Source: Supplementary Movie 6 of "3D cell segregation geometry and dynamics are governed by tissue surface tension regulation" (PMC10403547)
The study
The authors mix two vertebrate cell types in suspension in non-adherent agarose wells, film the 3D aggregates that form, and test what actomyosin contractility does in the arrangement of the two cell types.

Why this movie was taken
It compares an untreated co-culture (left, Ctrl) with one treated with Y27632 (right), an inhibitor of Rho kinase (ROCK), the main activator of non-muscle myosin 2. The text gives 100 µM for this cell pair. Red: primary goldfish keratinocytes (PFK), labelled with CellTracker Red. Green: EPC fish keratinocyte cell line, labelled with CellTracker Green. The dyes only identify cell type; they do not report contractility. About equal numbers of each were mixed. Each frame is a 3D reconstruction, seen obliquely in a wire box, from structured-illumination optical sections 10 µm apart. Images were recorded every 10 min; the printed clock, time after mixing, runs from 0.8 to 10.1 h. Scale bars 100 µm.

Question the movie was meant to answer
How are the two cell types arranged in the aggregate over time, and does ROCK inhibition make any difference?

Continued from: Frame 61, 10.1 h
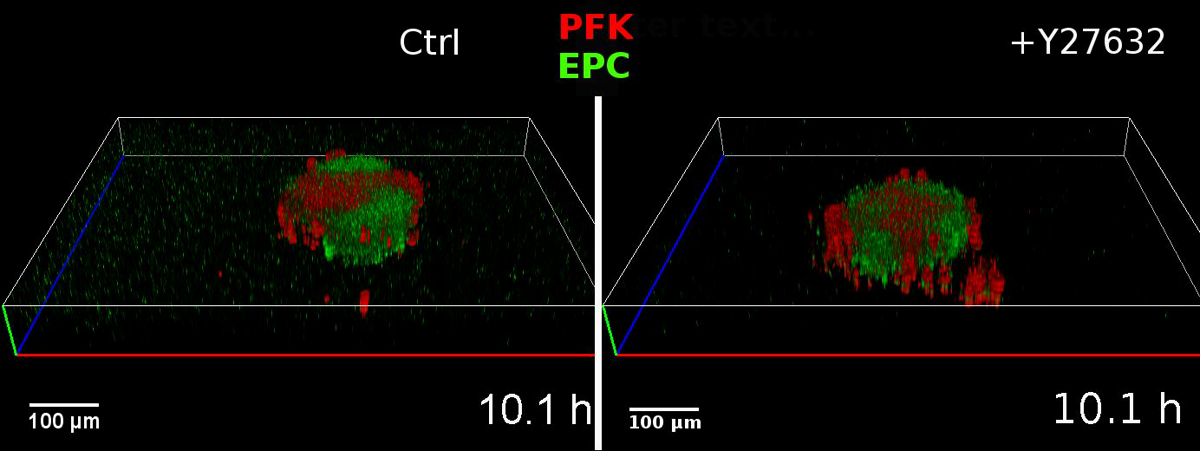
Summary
With agarose giving them almost no grip, PFK and EPC cells hold mainly to one another. Cadherin contacts and actomyosin tension would be expected to gather and round them, while motility lets them change neighbours. In monolayers these two types also segregate, apparently holding their own kind better than each other (PMC3280994). At 0.8 h both cultures are loose, gap-ridden and about equally patchy. The control closes most gaps by 1.1 h, rounds by about 2.4 h and is compact by 3.7–4.2 h; its apparent width falls by roughly 40% over the movie, mostly by then. EPC tracts and PFK patches coarsen, and by 7.4 h a nearly continuous PFK arc lies between EPC domains. The tissue turns between about 6.9 and 8.1 h, swings partly back, and turns slightly again before 9.2 h.

With Y27632, gathering lags but ends nearly as far along: the main mass also narrows by a little under 40%, after leaving a PFK clump separate by 3.7 h. It needs until about 4.7 h to shrink by the fraction the control reaches at 2.6 h. PFK and EPC domains coarsen later and less, with EPC partly surrounding a central PFK patch by 10.1 h. PFK stay on both rims, so neither culture forms a visible complete shell.

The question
The movie answers this partly. The mixed cells become large like-with-like domains, with PFK clusters left along the rim in both cultures (7.4 and 10.1 h). The control has a PFK arc between EPC domains; with Y27632, PFK are central and peripheral, with EPC between. Whether the upper PFK form an inner core cannot be read directly: imaging probably fades inside the tissue, so they may be interior cells seen in section. A separate untreated PFK/EPC aggregate from this study, viewed in projection, has PFK at the centre, EPC around them and a few PFK clumps outside, which favours a partial PFK core here.

ROCK inhibition seems to delay rather than prevent sorting. PFK–EPC boundary per visible area starts equal; it falls by roughly a third in the control, mostly by 6 h, but only by about a fifth to a quarter with Y27632, mainly after 5 h. No clear reversal of positions appears. One pair, unequal starting shapes, turning and hidden interiors leave the cause and final arrangement unproven.

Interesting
1. PFK collect as knobs around the rim in both cultures, while other PFK form broad inner-looking patches. The separate untreated aggregate also keeps PFK clumps outside its EPC-rich border. Rim PFK may be late to be incorporated, poorly adherent or simply motile; on a surface PFK crawl over ten times faster than EPC (PMC3280994). I am confident of their position, not its cause. Tracking single nuclei in optical sections, beyond 10 h, would tell.

2. The control turns as one body and partly swings back (about 6.9–8.4 h), while a loose PFK nearby stays put. Uneven rim-cell traction or fluid motion could drive it. The turning is fairly clear, its cause is not. Tracer beads, and replicates with protrusion blocked by Arp2/3 inhibition, would separate them.

3. Under Y27632, a PFK clump separates by 3.7 h and never clearly rejoins. PFK–PFK cohesion may exceed its hold on the mixed tissue, or it may be an undissociated fragment. The separation is clear; a link to ROCK is speculative. Replicates from filtered single cells, drug washout and measurement of PFK–PFK and PFK–EPC adhesion would test this.

